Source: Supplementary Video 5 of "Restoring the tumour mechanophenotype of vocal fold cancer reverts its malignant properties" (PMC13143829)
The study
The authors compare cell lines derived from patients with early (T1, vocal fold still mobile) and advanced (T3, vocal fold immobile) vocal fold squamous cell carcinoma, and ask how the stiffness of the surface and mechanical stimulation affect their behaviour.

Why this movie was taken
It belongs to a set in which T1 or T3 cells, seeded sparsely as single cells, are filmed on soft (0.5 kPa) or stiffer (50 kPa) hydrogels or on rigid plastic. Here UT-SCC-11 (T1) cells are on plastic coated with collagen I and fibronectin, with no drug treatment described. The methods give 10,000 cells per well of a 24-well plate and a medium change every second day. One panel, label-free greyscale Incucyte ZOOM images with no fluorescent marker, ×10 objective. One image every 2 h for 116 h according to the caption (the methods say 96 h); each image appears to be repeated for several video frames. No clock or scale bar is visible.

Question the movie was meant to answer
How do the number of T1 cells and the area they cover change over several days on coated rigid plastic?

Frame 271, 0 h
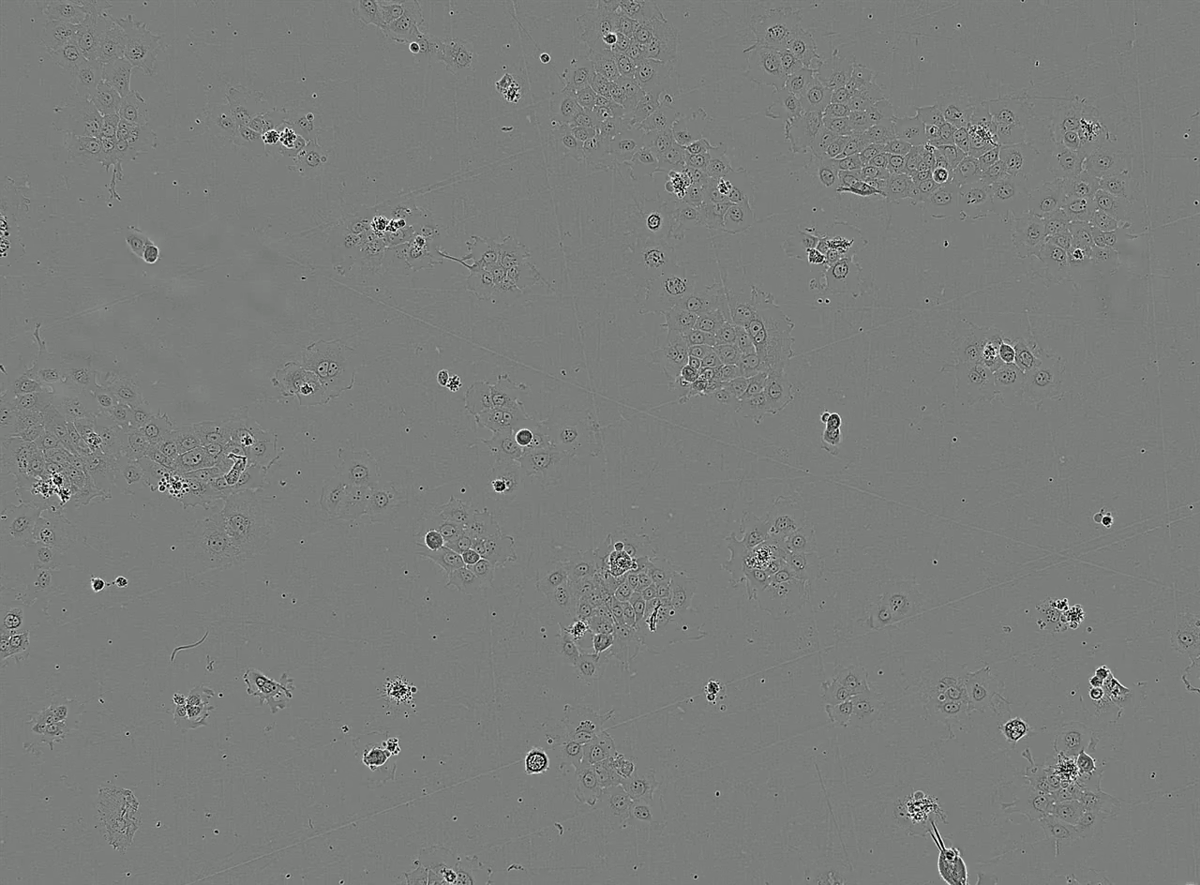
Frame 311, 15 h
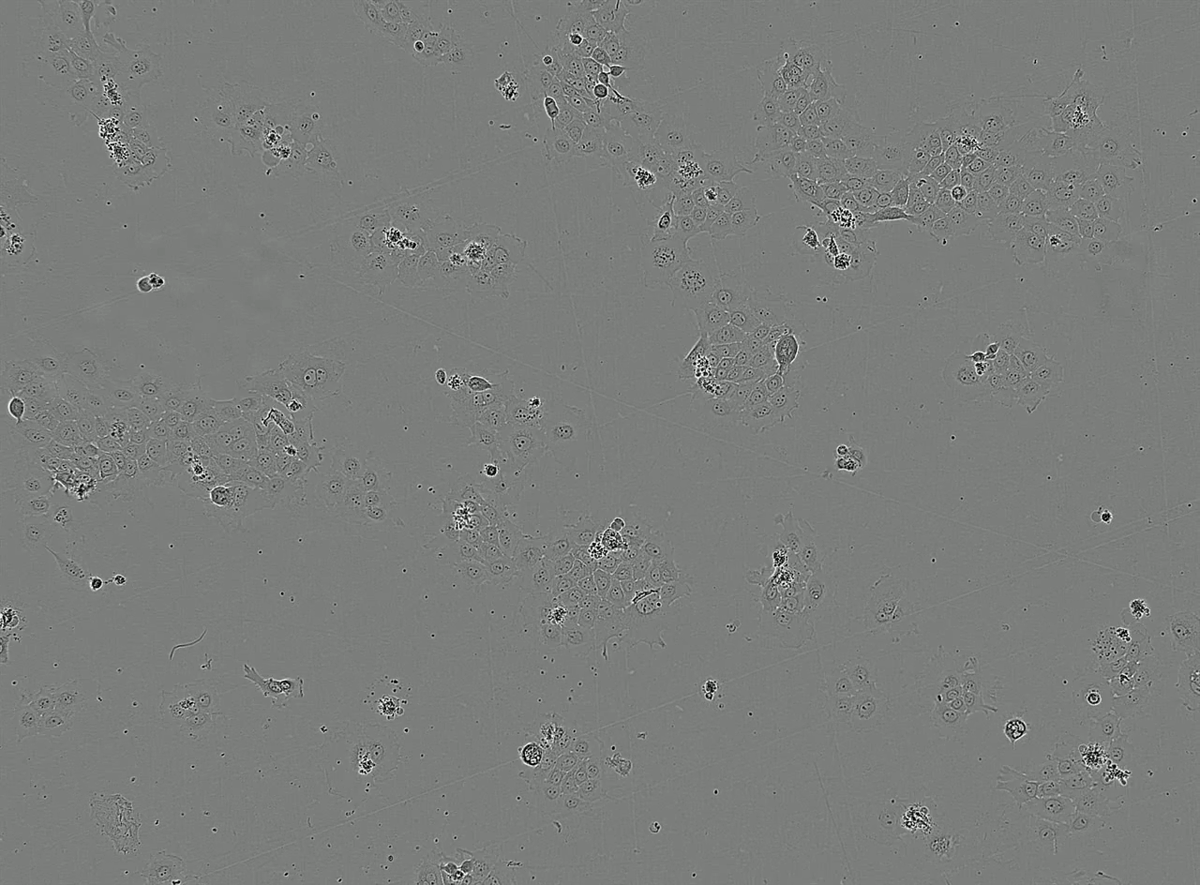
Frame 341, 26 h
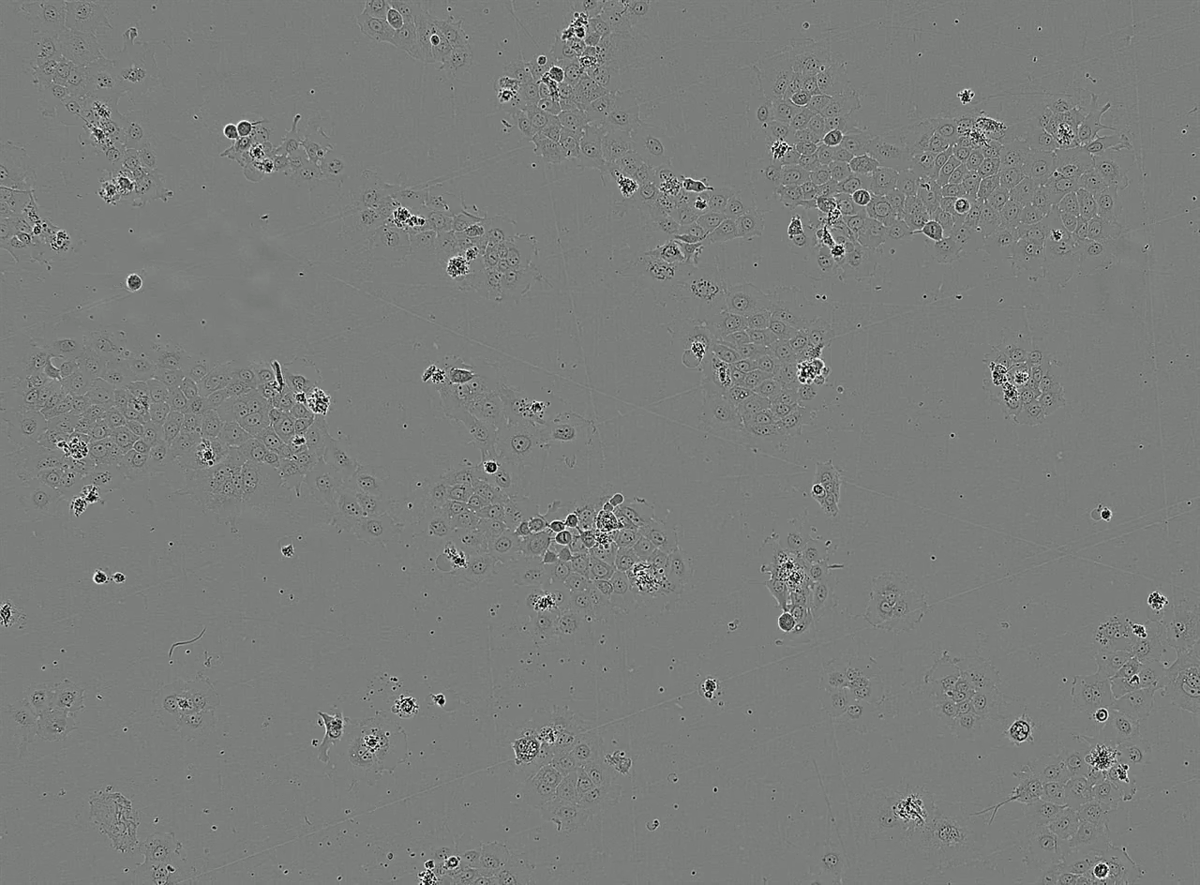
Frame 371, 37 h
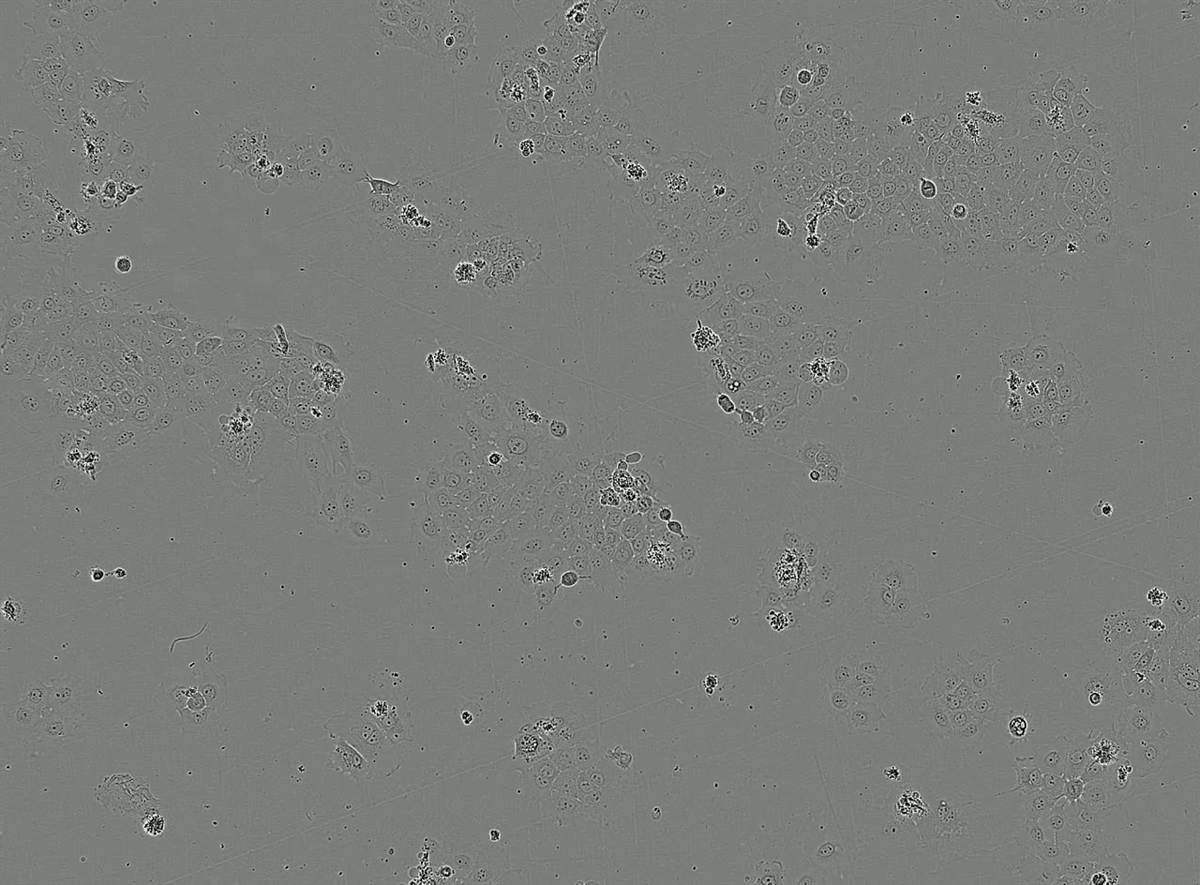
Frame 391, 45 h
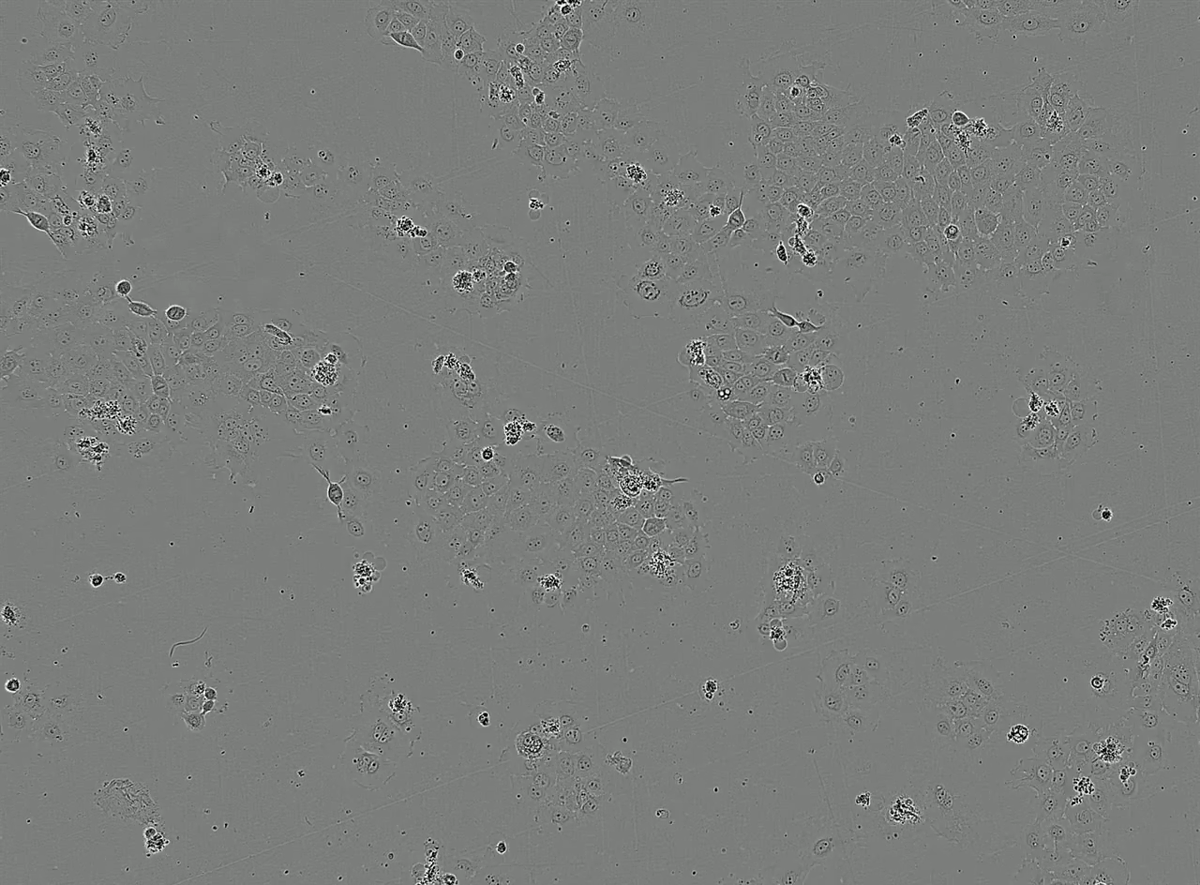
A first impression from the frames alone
A chain of cells rounds up together close to a new island junction, then flattens. Seen: at 23 h two islands are just meeting. At 26 h a row of neighbouring cells near that contact and beside old debris is compact and dark, and at least one may carry a central bar. By 30 h most of the patch is flat. A similar local cluster of spheres and long-tailed cells appears at 100 h at the bottom of this island, where it nears the lower right island, and mostly resolves by 104 h. The notes treat the first burst as contraction perhaps triggered by dying neighbours. Inference: meeting of islands could itself set off a wave of actomyosin tension, or the patch could be a clone in synchronous mitosis. Rounding also occurs away from junctions, so chance remains possible.

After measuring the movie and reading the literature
Neighbouring cancer cells divide together near touching colonies
A row of throat-cancer cells that briefly balls up beside the place where two colonies have merged is mostly three or four neighbours dividing at about the same time, and divisions in this movie show no measurable preference for such meeting places.

The first reader saw a row of neighbouring cells go dark and compact near a new junction between two islands, then flatten. The row is there. Its timing needs correction: the file has 58 images at 2 h spacing, so the event sits at about 66-70 h, and the islands met at about 60-64 h. The rounding follows contact by several hours.

The tests that matter for cause could not be run, or came out against it. Minute-scale imaging and a chromatin marker are absent. A map of mitoses against island merges shows no enrichment: 19 of 80 within 80 px and 8 h of 34 merge sites, against 16.3 expected (p=0.26), with no significant result at six settings. Retractions without division were not mapped.

What are the rounded cells? At 68 h the chain holds one cell with a metaphase bar and two convincing daughter pairs, so three divisions, plus one possible pair whose predecessor was already retracted, and one compact cell beside debris that never divided. Counted by hand, nuclei in the patch rise from 5 to about 9-10 while landmark nuclei do not change. The reader's own test was that division should nearly double nuclei and contraction should not, so the burst is mainly division, in three or four of five cells.

Why together? This is untested. Two of the dividing cells trace by eye to adjacent small nuclei at 44 h and may be sisters with a cycle of roughly 24 h. The clustering test depends on choices: p=0.016 for four events at 40 px, 0.22 at 80 px, and 0.22 or more if the possible pair is dropped. Without this burst, mitoses are not clustered at all. Chance remains possible.

An isolated island also shows a burst at 56 h, partly mitotic and partly contraction or death. T1 cells on Matrigel-coated plastic show small clusters of division figures at three places; two other movies were not examined closely enough to say.

The second burst, at 108 h, differs. It contains a dividing cell but also long-tailed cells with visible nucleoli; one, marked by a vesicle, keeps a single nucleus. It occurs in two separate islands in the same image, which a single junction does not explain; its cause is unknown.

The paper uses this movie for confluence only (Fig. 2j, Extended Data Fig. 3a). Similar cycle lengths among sisters and cousins are well established (PMC7018508). The observation is real, mitosis of neighbours fits the first burst best, a junction-triggered tension wave is not supported, and the finding is ordinary.

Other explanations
1. Contraction wave set off by meeting of islands (about 0.05). For: the patch lies near the contact, and transient retraction without division does occur in this line. Against: division figures and nuclear gain; lag of 4-8 h; 19 of 80 mitoses lie within 80 px and 8 h of any of 34 merge sites against 16.3 expected (p=0.26), and 7 of 80 against 8.0 at 50 px (p=0.70). These are mitoses: non-mitotic retractions were not mapped against merges.

2. Neighbours contracting round a dying cell (about 0.05 for the whole burst; likely for one cell). For: the cell at (588,540), with radial fibres, touches debris in three images. Against: it does not explain the pairs, the plate or the nuclear gain.

3. Junction- or stretch-triggered entry into mitosis (about 0.04). For: stretch is known to promote mitosis; a metaphase at f351 and two pairs at f361 lie in the left part of the merged island; at the widest radius observed counts exceed expectation slightly (32 of 80 against 27.0, p=0.13). Against: no setting is significant.

4. Medium change or plate handling. The largest image jumps are at f451-461, not at f341 or f541. It cannot be excluded for f541, which hits two islands in one image; the medium was changed every second day but no clock times are given.

The remaining few per cent covers a mixed event with fewer divisions than counted.

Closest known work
PMC7018508 (Kuchen et al. 2020; opened by keyword passages) is the nearest paper opened: in live-imaged neuroblastoma lineages, cycle lengths correlate among sisters, first cousins and second cousins, and sister similarity is described across many cell types. Same: related neighbours divide at similar times. Differs: full lineage trees and another cell type; here kinship is inferred for two cells. Left as new: nothing beyond one example in a T1 vocal fold line.

PMC10530101 (not opened; abstract opening): states that stretch promotes mitosis through Piezo1 and ERK; nearest to the junction-trigger idea.

PMC5104517 (not opened; abstract opening): strain brings MDCK cells into S/G2, and division needs further beta-catenin activation.

No hit in the four searches described bursts of rounding at meeting islands.

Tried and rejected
- Time labels: rejected the 3.7 h spacing implied by the stills; 58 images at 2 h fit the caption.
- Drift, splice or focus as the cause: rejected.
- General clustering of mitoses (time shuffle of 79 events): 9 same-image pairs within 45 px against 4.8 expected, p=0.051; 6 against 4.3, p=0.26, without this burst; no excess at 60-120 px (p=0.22-0.59).
- Enrichment near fusion sites: none at six settings. Limits: merge sites come from a texture mask, some may be debris or protrusion contacts, and mitoses were picked by eye from thumbnails, not blind; the thumbnails covered candidates only up to about f391, and the last image is incomplete. A first run of the test gave no output.
- Automatic detector of short-lived compact bodies: both f541 groups and the f341 patch are among its largest main-movie clusters, but the f341 cluster of 4 is centred on the debris at (607,521), so it includes debris as well as rounded cells. It is not an independent count.
- The isolated f281 island shows plates and rounding without a junction, but its nuclei do not clearly double by f291 and one body looks dead, so it is not claimed as pure mitosis.

